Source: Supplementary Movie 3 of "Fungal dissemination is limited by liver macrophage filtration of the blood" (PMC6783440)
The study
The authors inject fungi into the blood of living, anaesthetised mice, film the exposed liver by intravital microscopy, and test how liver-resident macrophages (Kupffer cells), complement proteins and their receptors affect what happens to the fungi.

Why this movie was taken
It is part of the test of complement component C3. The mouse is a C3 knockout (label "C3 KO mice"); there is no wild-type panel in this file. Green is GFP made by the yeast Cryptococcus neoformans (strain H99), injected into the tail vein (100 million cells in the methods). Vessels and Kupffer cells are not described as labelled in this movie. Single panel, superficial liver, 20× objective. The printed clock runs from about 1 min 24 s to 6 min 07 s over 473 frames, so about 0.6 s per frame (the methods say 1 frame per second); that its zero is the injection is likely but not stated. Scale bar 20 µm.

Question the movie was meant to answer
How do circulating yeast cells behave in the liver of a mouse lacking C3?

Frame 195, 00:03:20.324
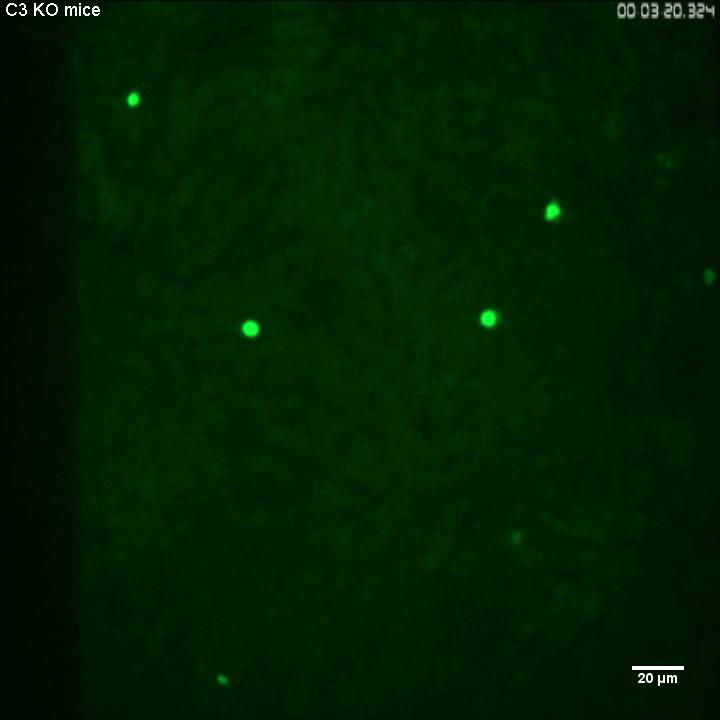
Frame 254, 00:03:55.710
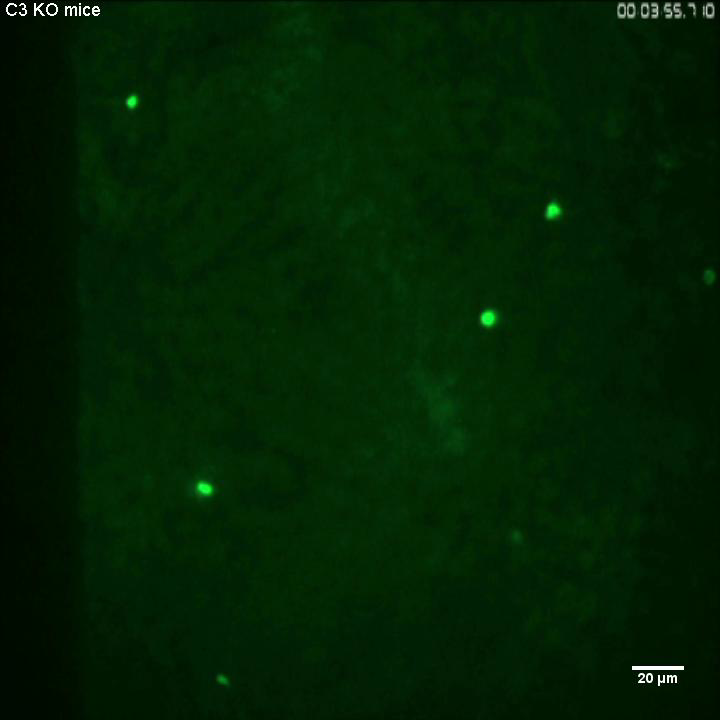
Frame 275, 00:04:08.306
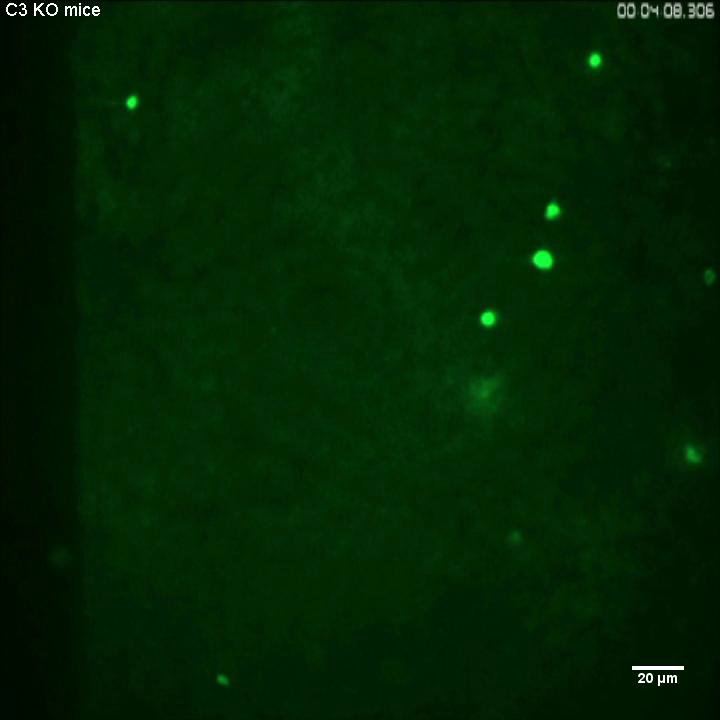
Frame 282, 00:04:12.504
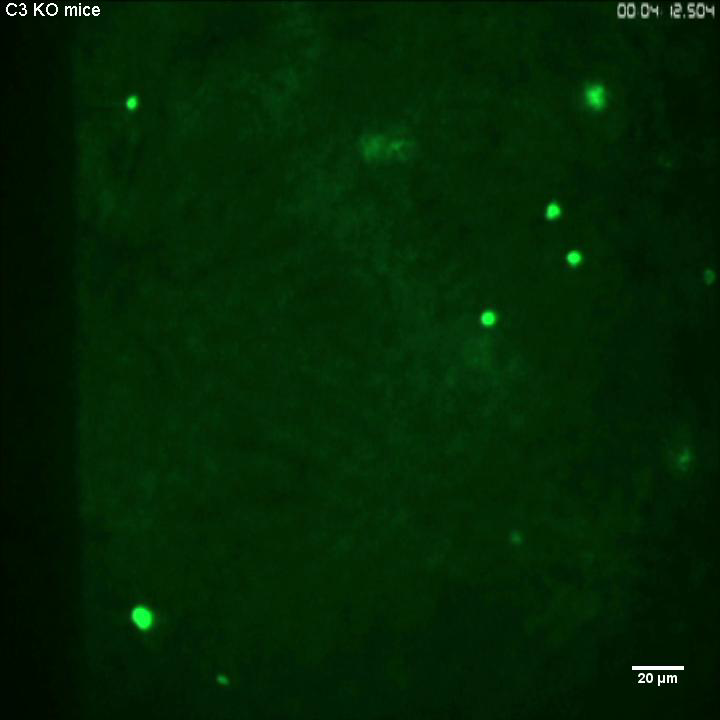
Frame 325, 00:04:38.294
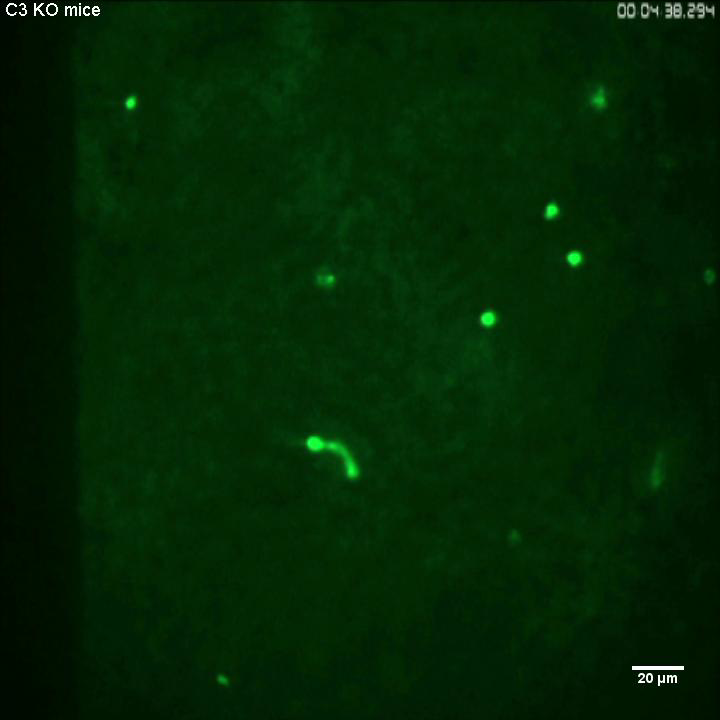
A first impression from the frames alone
Two different yeast lodge one after the other at the same spot, and both are released within about 15 s. The central yeast came loose at about 3:09.5 and relodged at this spot (held about 12.5 s, frames 181-203). Almost two minutes later a different yeast, freed from a separate 27 s hold, relodged within about 2 µm of the same place (held about 15 s, about frames 369-395). The two came from different previous sites, and the second looked dimmer and probably deeper. The notes describe both stops but do not link them. Inference: the liver has a fixed feature here that stops yeast briefly without C3, such as a narrowing, a branch point, a slow-flow pocket or a Kupffer cell that grips weakly. The similar short hold times suggest that the site, and not only the yeast, sets how long a stop lasts. Coincidence or two sinusoids stacked in depth remain possible.

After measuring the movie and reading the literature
Two yeast stop briefly at one spot
In one liver movie from a mouse lacking complement C3, two different yeast cells paused about two minutes apart at positions 2.3 micrometres apart in the image and left within 13-16 seconds, but they lay at different depths, and one such pair among 24 stops is within what chance would give.

The tests that would make this more than a coincidence came out against it or could not be run: the two yeast were at different depths, repeat stops were not shown to exceed chance, no repeat was seen in 19 releases in other panels, and vessels and Kupffer cells are unlabelled.

Circulating Cryptococcus yeast stop suddenly in liver sinusoids, and without complement C3 many let go again. The first reader noticed two different yeast pausing at one spot. As an observation of one pair in one movie, that holds. The central yeast, held since frame 35, left at 176-180 and stopped at about (251,328) for frames 181-202, about 13 s. Later another yeast, held 27 s at (314,443), broke free at frame 361 and stopped at (245,326) until frame 394, about 15-16 s. The tissue moved during the second stop, but by frames 388-393 two in-focus resident yeast were back in place, and there the positions differ by about 6 px, 2.3 µm, less than a yeast diameter.

The second yeast was bright and sharp before it moved, but dim and blurred at the site, and stayed so after neighbours refocused; the first was sharp at that same focus. They came from different sides and left up-left on tracks about 5 µm apart. That fits a confluence of sinusoids, or two channels overlapping in depth.

Twenty-four stops scattered at random over the travelled paths give at least one pair within 3 µm in 21% of trials (42% on path centre-lines, 8% over the whole field). One was seen. The second yeast had about a 6% chance of stopping so close along its own route, but the site was picked afterwards. The same search found reuse after 0 of 7 releases in wild-type, 0 of 10 in PBS control and 0 of 2 in macrophage-depleted panels, the single PBS hit proving empty on viewing; these are small numbers.

Similar hold times do not establish that the site sets the hold: 18 releases followed holds of 3 to 281 s, 6.5% of random pairs match this closely, and the second yeast's earlier release coincided with the start of a tissue movement.

The paper reports sudden stops, release, more escape without C3, and proposes mechanical trapping; I found no report of a site used twice, including in Supplementary Fig. 5. Tumour cells are known to stop at sinusoid entrances set by vessel size. I favour coincidence in projection (about 0.55) over a single shared narrowing or confluence (about 0.3). What is seen is the pair; any cause is inferred.

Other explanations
1. One fixed narrowing or sinusoid confluence used twice (about 0.3). For: offset below one cell diameter, two entries, one exit direction, 6% conditional chance. Against: different depth, offset exits, no clear reuse in 19 releases in other panels. Inference only; vessels unlabelled.
2. A weakly gripping Kupffer cell at the site (about 0.1). For: the paper finds most stopped yeast beside Kupffer cells, and retention needs C3/CRIg; such a cell could span both depths. Against: none labelled, untestable here.
3. Artefact: drift, flicker or the same yeast returning (about 0.05). Against: registration, continuous separate track of yeast 2, site empty between.
Separate claim, that the site sets the hold time: not supported. Holds in 18 releases ran from 3 to 281 s (some ends may be focus loss). 5 of 18 lay between 8 and 20 s. Random pairs agree within x1.25 in 6.5% and within x1.5 in 14%, so the match is somewhat unusual but is a single post hoc pair. Yeast 2 left its earlier site at 361, as a tissue/focus excursion began at about 360, and left this site about 4 s after it ended, so tissue movement may have contributed; untested.

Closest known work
PMC6783440 (opened, passages and figures): same movie; transient stops, higher escape without C3, mechanical trapping proposed. Differs: no site-by-site analysis.
PMC2364062 (opened, passages): tumour cells stop abruptly in mouse liver, mostly at sinusoid entrances where vessels are smaller than the cells, so anatomy sets stop sites. Differs: tumour cells larger than the sinusoid; sequential reuse not in the passages read.
PMC7960509 (opened): commentary on the source paper; nothing on site reuse.
Other searches: no title or opening reported sequential stopping at one sinusoid site; those papers were not opened.
LEFT AS NEW: only the single-pair observation of near-coincident stops, not shown to exceed chance.

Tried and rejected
Drift as the cause of the overlap: rejected with resident yeast and texture registration. Same yeast seen twice: rejected by tracks. Global defocus as sole reason yeast 2 is dim: rejected, since it stayed blurred after neighbours refocused. PBS reuse candidate: rejected on viewing. General excess of repeat stops: not found. A check gave no output and was rerun as a check. Automatic pair lists in checks were dominated by flicker of faint spots and cut off, so a check, restricted to bright released stops, was used. Stops for the chance test were merged by hand, and the mask ignores depth.

